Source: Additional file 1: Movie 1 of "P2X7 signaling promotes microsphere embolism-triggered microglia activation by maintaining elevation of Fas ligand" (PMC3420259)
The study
The authors block small brain vessels of rats and mice with injected microspheres, and use cultured microglia to test how the purinergic receptor P2X7 and FasL relate to microglial activation and motility.

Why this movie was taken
It is the wild-type, no-antibody condition of a chemotaxis assay; companion movies show P2X7-knockout microglia and wild-type microglia preincubated with a FasL-blocking antibody. Primary microglia from the cortex of 1-day-old mice were plated on glass-bottom dishes. A micropipette tip placed at the centre of the imaging field slowly releases the ATP analogue ATPγS (1 mM) to make a gradient. Transmitted light (phase contrast according to the methods), 20x air objective, no fluorescent marker, single panel. Recording lasted 30 min; the file has 44 frames, frame interval not stated. No clock or scale bar is visible in the frames supplied.

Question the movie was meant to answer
Do wild-type microglia change shape or position when exposed to a local source of ATPγS, and if so, how and in which direction?

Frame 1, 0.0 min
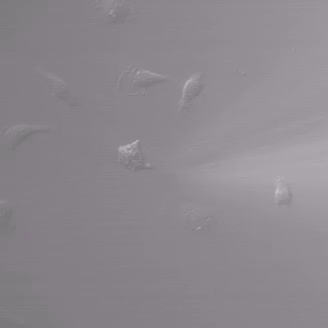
These are primary mouse microglia, the brain's resident immune cells, crawling on glass by pushing actin-rich lamellipodia forward and retracting their rear. They sense nucleotides leaking from damaged cells. From other work, P2Y12 drives microglial migration toward ATP/ADP through PI3K and phospholipase C (PMC7290360), probably by way of Rac-driven actin assembly, whereas P2X7, a cation channel, needs far higher ATP (PMC10814008) and drives calcium entry and potassium loss. ATPγS resists hydrolysis, so its gradient should persist longer than one of ATP. It can act on several P2 receptors, so this movie alone cannot assign a response to P2X7; that needs the knockout and FasL-blocking companions.

The cells start scattered and without a common orientation toward the pipette, whose out-of-focus shaft narrows to a tip near the field centre. Several are already polarised. The upper-centre cell spreads a thin, fan-like lamellipodium away from the source, with its tapered end on the opposite side, so its polarity probably predates the gradient. Its spindle-shaped neighbour, the cell above the tip, already has its narrow, slightly ruffled end toward the source. Others are thinly spread, elongated or compact, and one broad cell sits at the upper edge of the field. The cell nearest the tip is angular, with a coarse surface and a short process pointing toward the tip. That could be an early response, but without a pre-release frame it could equally be its resting shape.

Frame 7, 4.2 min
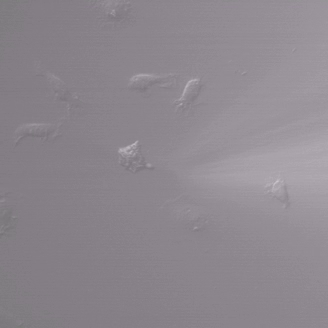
The microglia are repolarising toward the ATPγS source: they withdraw old fronts, then build new ones on the side facing the tip. The upper-centre cell loses its away-facing fan by about 2 min and by 4.2 min extends a thin lamella from its former tapered end. The cell above the tip puts out its first clear ruffles on its tip-facing end at 4.2 min, and the leftmost cell similarly turns its tail into a ruffled front. The shaft-side cell rounds up by about 2 min, then spreads toward the tip, leaving a narrow rear.

The new fronts appear almost together: cells at different distances and on different sides all start protruding between 3.5 and 4.2 min, while the angular cell stays unchanged and equally sharp, so a focus change is not the cause. A slow outward wave of nucleotide would not give this synchrony. More probably the ATPγS level rose across the whole field shortly before, since so small a molecule should diffuse over this distance quickly. The cell just below the tip already has a faint tip-facing edge at 0.7 min, so that sheet may predate the response.

Retraction probably reflects actomyosin contraction, and the new fronts PI3K–Rac-driven actin assembly; neither identifies the receptor. Cell bodies have moved little, so this is mainly reorientation. The initial process of the angular cell is more likely a resting feature than an early response.

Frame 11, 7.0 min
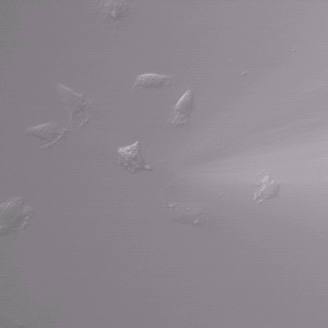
The microglia now go from turning to travelling: several advance toward the ATPγS source by pushing out a front and then pulling in the rear. In the cell above the tip, the ruffled lamella extends first, by 4.9 min; the rear follows and tapers by 5.6 min, then net advance slows while the front keeps ruffling. The two left-hand cells shorten their tails and broaden fronts facing the source, and the shaft-side cell loses its narrow rear and moves inward behind a ragged lamellipodium. A cell that was only a sliver at the left edge spreads a ruffled margin into view. This sequence fits actin-driven protrusion coupled to myosin-driven rear retraction.

The upper-centre cell does not travel. It withdraws the lamella it had just made and becomes a smooth spindle lying across the direction of the source, so its first choice of front did not hold.

The cell just below the tip also behaves differently. Its thin sheet expands in a wide arc by 4.9 min, then folds and largely withdraws, leaving ruffles. Near the source, strong stimulation may drive broad spreading, followed by contraction or receptor desensitisation, though poor adhesion could also explain the collapse. The angular cell still does not respond despite its proximity, so it is probably unhealthy or insensitive; being close to the source is not sufficient.

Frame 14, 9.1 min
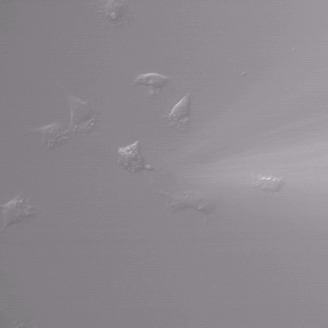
The microglia keep steering toward the ATPγS source, and each does so by its own route. The upper-centre cell, which had dropped its earlier fronts and lay as a spindle, opens a new front on its flank: a small ruffle by 7.7 min, a thin process by 8.4 min and a short, broader lamella by 9.1 min. Signalling on its source-facing side probably triggers local Rac-driven actin assembly without reusing an existing pole. The left-hand pair advance behind ruffled fronts; the upper one draws in its tail, leaving a thin strand that is probably still adherent.

The cell just below the tip recovers: its body shifts toward the source, its trailing edge becomes concave, it extends a thin process ahead, and by 9.1 min a fine strand is left behind its rear. Its earlier collapse was therefore temporary, which argues against lasting desensitisation or detachment.

The shaft-side cell instead moves its ruffles from the tip-facing edge to the side facing the shaft and stops approaching the tip. Local distortion of the gradient or random front switching could explain this. The angular cell remains unresponsive.

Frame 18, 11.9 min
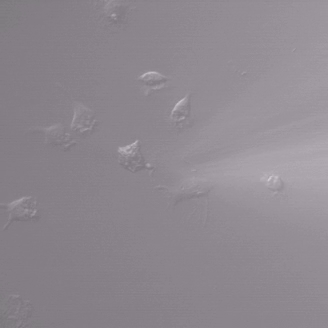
The microglia keep closing in on the ATPγS source, now limited partly by how readily each rear lets go. The cell just below the tip shows this best: its body and a thin front sheet move toward the tip while the concave rear pulls up, lengthening the strand already behind it and leaving a second set of fine strands by about 11 min. These are probably retraction fibres, membrane still held at old adhesions as myosin pulls the rear forward. The lower-left cell has drawn further into view behind a ruffled front, trailing two tails. Another broad cell spreads in from the lower-left corner, so cells beyond the field are motile too, though one brief entry does not show recruitment from there.

The upper-centre cell widens its flank lamella and draws in its two old poles, consolidating its turn, but its body has not yet moved closer. The cell above the tip swaps an off-axis ruffle for a more central one, with little net advance.

The shaft-side cell briefly ruffles back toward the tip, then rounds up between 11.2 and 11.9 min. Contraction with loss of adhesion is likely; its earlier rounding preceded respreading, so this need not mean death.

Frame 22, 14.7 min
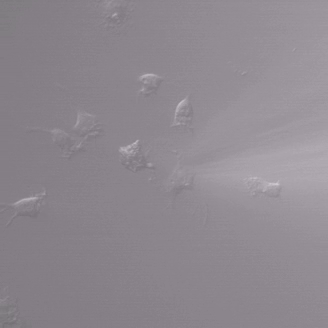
The shaft-side microglia rebuilds a front toward the ATPγS source, so its rounding was a reversible reset rather than death. It respreads as a ragged sheet by 12.6 min, shifts its fringe sideways, then from 14.0 min pushes a ruffled lamella toward the tip, leaving a compact rear. Renewed adhesion and competition between Rac-driven fronts could explain this trial-and-error steering.

The cell just below the tip has nearly arrived. It withdraws its side process and sends a thin one alongside and beyond the tip, perhaps exploring where the gradient gives little direction; old retraction fibres stay behind. The cell above the tip broadens its front and becomes bullet-shaped, while the upper-centre cell pulls in its old poles and thickens its new front. The left pair and lower-left cell still advance behind ruffled fronts.

The angular cell stays inert. The lower-left corner cell has withdrawn toward the edge, so sustained recruitment from beyond the field is not shown.

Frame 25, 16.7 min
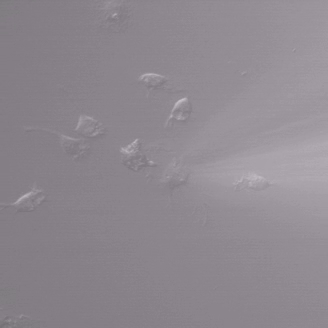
The microglia still home on the ATPγS source, but those closest to it now spend more effort re-aiming than advancing. The shaft-side cell shows the clearest travel: its ragged front extends first, its rear is still compact at 16.0 min, then its body moves forward and leaves a tapered tail, as expected if myosin pulls the rear after actin-driven protrusion. The lower cell of the left pair also advances while its tail end stays put, so the tail stretches; the lower-left cell releases one of its two tails by 16.7 min.

The cell at the tip spreads a broad, very thin sheet past it by 16.0 min, then largely withdraws it into ruffles, repeating its earlier spread-and-collapse. Repeated bouts suggest cycling between Rac-driven protrusion and contraction, perhaps where the gradient is shallow or receptors near saturation. The cell above the tip replaces its central front with an off-axis process, and the upper-centre cell trades its lower lobe for a thin lamella on another side.

The angular cell changes for the first time: its body shifts slightly toward the tip, by less than a tenth of its width, and the ridges on its surface begin to rearrange, as the tip cell's processes reach the space beside it. It may be responding weakly, or a neighbour may be tugging it.

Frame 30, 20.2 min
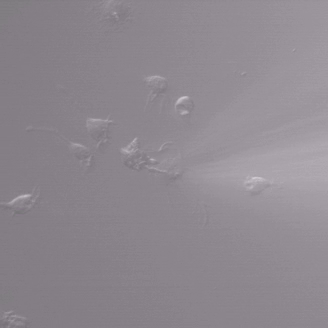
The microglia nearest the ATPγS source have stopped making net progress and now spread and contract in place, while cells farther away still approach. The cell at the tip spreads a thin, ruffled sheet sideways toward the angular cell from about 17.4 min, even as its rear tail is still thinning to a faint strand. By 20.2 min the sheet's edges have thickened into curled ruffles, probably from actin-rich membrane folding back where it adheres weakly. The two cells now touch or overlap and their borders are hard to separate. The angular cell's surface goes on rearranging but its body hardly moves, so this may be its own activity or pulling by its neighbour.

The cell above the tip loses its source-facing process and rounds up by 20.2 min, a contraction that may prove reversible. The upper-centre cell first extends sideways toward it, then drops that lobe and sends thin processes toward the source: another front switch. The left pair keep advancing behind finger-like ruffles, the lower one still tethered by its stretched tail. The shaft-side cell pulls its front back and the lower-left cell slips back slightly, so approach is intermittent.

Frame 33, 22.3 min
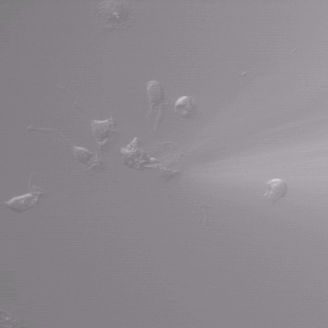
The shaft-side microglia reverses: it converts its rear into a front and moves away from the ATPγS tip. Ruffles spread around its tail by 20.9 min, the body shifts into that region by 21.6 min, and by 22.3 min it is rounded with a small ragged fringe, having given back most of the ground it had gained. Loss of the old front, with Rac activity switching to the opposite pole, could explain this; so could a gradient distorted by the nearby shaft. Attraction is therefore a bias, not a fixed course.

The upper-centre cell does the opposite, committing to its source-facing front. It narrows from a broad cap to an elongated body, extends its processes and draws its rear inward. The lower-left cell pulls in its tail, while the lower cell of the left pair inches forward, still tethered.

Beside the tip, the curled ruffle breaks up by 20.9 min and a faint new arc appears by 22.3 min, continuing the spread-and-fold cycle in the space between the tip cell and the angular cell. The cell above the tip stays rounded, and the angular cell does not travel.

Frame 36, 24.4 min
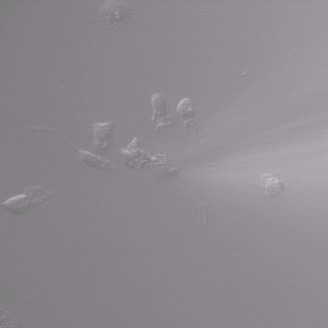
The microglia renew their approach to the ATPγS source after the recent pauses, showing that rounding and reversal do not abolish their ability to respond. The cell above the tip, rounded since 20.2 min, sends thin processes toward the source by 23.7 min and has a short ruffled front by 24.4 min. The shaft-side cell puts out a tip-facing process at 23.0 min, then shifts slightly inward behind new ruffles, so its retreat was brief. Contraction probably relaxes enough for Rac-driven actin assembly to restart on the side with more nucleotide.

The upper-centre cell exchanges its long processes for a compact ruffled front as its rear moves up, a clear step of net travel. The lower cell of the left pair also advances with a pointed front, its tail still stretched. The lower-left cell spreads a broad ragged lamella, but its body has not followed.

At the tip, the thin sheet expands by 23.0 min and folds by 23.7 min into ruffles lying against the angular cell. By 24.4 min this loop is joined to the angular cell's short process and a gap separates it from the tip cell's dense body. Some of the spreading membrane may therefore belong to the angular cell, or the tip cell may be drawing its sheet onto it.

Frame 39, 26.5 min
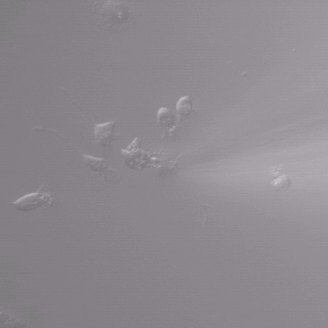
The microglia still converge on the ATPγS source in alternating steps, with bodies now catching up with fronts made earlier. The lower-left cell shows this best: the broad lamella it had spread by 24.4 min compacts into ruffles while its body and rear move forward, so the front held its ground as the rear let go, probably through myosin contraction. The upper-centre cell likewise shortens and rounds by 25.8 min as its rear moves inward behind a small ruffled front. The lower cell of the left pair swaps its pointed front for a thin, broad sheet but gains little ground, its tail still anchored.

Other cells slip back. The cell above the tip loses its new front by 25.8 min and becomes a smooth oval, so that restart was brief. The shaft-side cell spreads toward the tip at 25.1 min, then rounds and shifts away, and by 26.5 min its ruffles are on the flank facing the shaft rather than the tip. Ruffling continues between the tip cell and the angular cell, and a thin process extends past the source, consistent with local exploration rather than travel.

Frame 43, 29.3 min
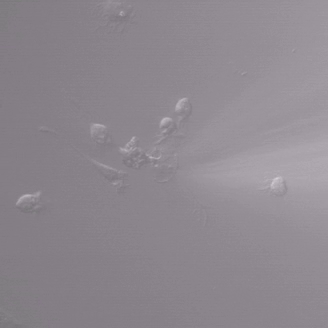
The microglia end the recording still biased toward the ATPγS source, but contraction keeps interrupting their advance. The lower cell of the left pair gains most: its body elongates and moves inward behind a ruffled front, while its tail thins until the middle is barely visible, leaving a stub at the old anchorage. The tail has either stretched extremely thin or broken. The upper-centre cell also shifts toward the tip and spreads a thin lamella ahead of its rounded body by 29.3 min. The cell above it, smooth at 26.5 min, regrows a source-facing process, and the shaft-side cell sends fine processes tipward, so neither has lost responsiveness.

The lower-left cell edges in until about 28 min, then withdraws its front, rounds and slips back, and the upper left-pair cell slips back slightly. At the tip, loops and ruffles give way to another thin, wide sheet, consistent with repeated Rac-driven spreading and contraction. Some of the loops arise at the angular cell's short process, so it may share in this activity, though its body does not travel. Together these wild-type cells show directional but intermittent chemotaxis; whether it needs P2X7 or FasL rests on the companion movies.

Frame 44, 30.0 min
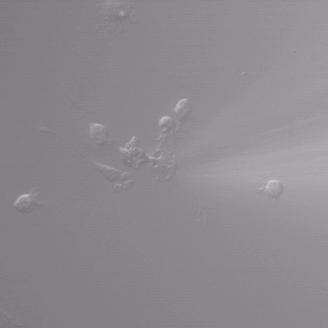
The microglia are still remodelling toward the ATPγS source in the last frame, so the response has not run down within 30 min. The shaft-side cell shows a small completed step: its body shifts tipward and rounds while the fine processes it had sent that way shorten, as expected if they adhered and contraction drew the body up behind them. The lower cell of the left pair also gains ground, spreading a broader, ruffled front as its tapered rear edges forward.

The upper-centre cell narrows its wide lamella, and a thin process now spans the gap to the membrane at the tip, though which cell owns it is unclear. The tip cell's sheet pulls in slightly and its rim thickens, probably the start of another fold. The cell above largely loses its regrown process, and the lower-left cell slips back while keeping thin source-facing extensions. Direction sensing therefore seems to outlast net movement in some cells; the angular cell has still not travelled.

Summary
Primary microglia crawl by pushing out actin-rich lamellipodia and pulling in their rears; nucleotide receptors probably bias where new fronts form. At 0.0 min they lack a common orientation. Some old fronts are withdrawn by about 2 min; between 3.5 and 4.2 min cells on several sides start new fronts almost together, and by 9.1 min most have source-facing ones. The lower cell of the left pair then travels steadily and closes about 60% of its distance to the tip by 30.0 min. The upper left-pair cell closes about a third. The upper-centre cell switches fronts repeatedly without moving closer until about 18 min, then closes about 40%. The cell below the tip arrives at about 14–17 min and thereafter spreads and folds there. The cell above the tip gains about a fifth by 9 min, then stalls. The shaft-side cell approaches until 16.7 min and gives back most of it by 22.3 min; the lower-left cell moves into view, then shuttles without lasting gain after about 15 min. A spread cell at the top edge and the angular cell do not travel, but the angular cell's surface begins to rearrange from about 15 min, as the tip cell reaches it.

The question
Yes, most wild-type microglia here change both shape and position. They withdraw old fronts, form ruffled lamellae facing the source, then move their bodies toward it, with pauses and reversals. The frames at 0.0, 4.2, 9.1, 16.7 and 30.0 min show this best: cells starting on different sides move inward, which random crawling or one-way flow would not readily explain. In the companion movies, several P2X7-knockout cells still ruffle, yet none of ten followed comes appreciably closer to the tip and one moves away; with FasL antibody, none of five approaches. That fits a need for P2X7 and FasL in travel, but each is one field. The knockout cells are already mostly rounded and clustered at the start, and none of the three movies has a vehicle control or a known release time, so differences in starting state or gradient remain possible.

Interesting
First, protrusion starts almost synchronously at 4.2 min in near and far cells. Either nucleotide crossed the field quickly after release began, or the cells share a fixed delay between receptor and actin. I am fairly sure of the synchrony, not its cause. Test by adding a fluorescent tracer to the pipette, recording before release, and imaging calcium.

Second, five cells are compact or rounded at 30.0 min, several with thin source-facing processes, and fine strands left by the cell below the tip persist long after it moved away. Contractility may rise while direction sensing persists; phototoxicity is an alternative. The strands are probably retraction fibres, which in other cells carry migrasomes (PMC9786993). Confidence is moderate for the fibres, low for function. Test with vehicle, lower light, ROCK inhibition, membrane dye and tetraspanin-4 labelling.

Third, the angular cell stays unchanged until its neighbour reaches it, and later folds of membrane end on it. It may be a damaged cell being probed or engulfed, and could leak attractants that confound the gradient; or it may be a weak, late responder. This is speculative. Test by moving the pipette, using a viability dye, staining phosphatidylserine and labelling the two membranes differently.

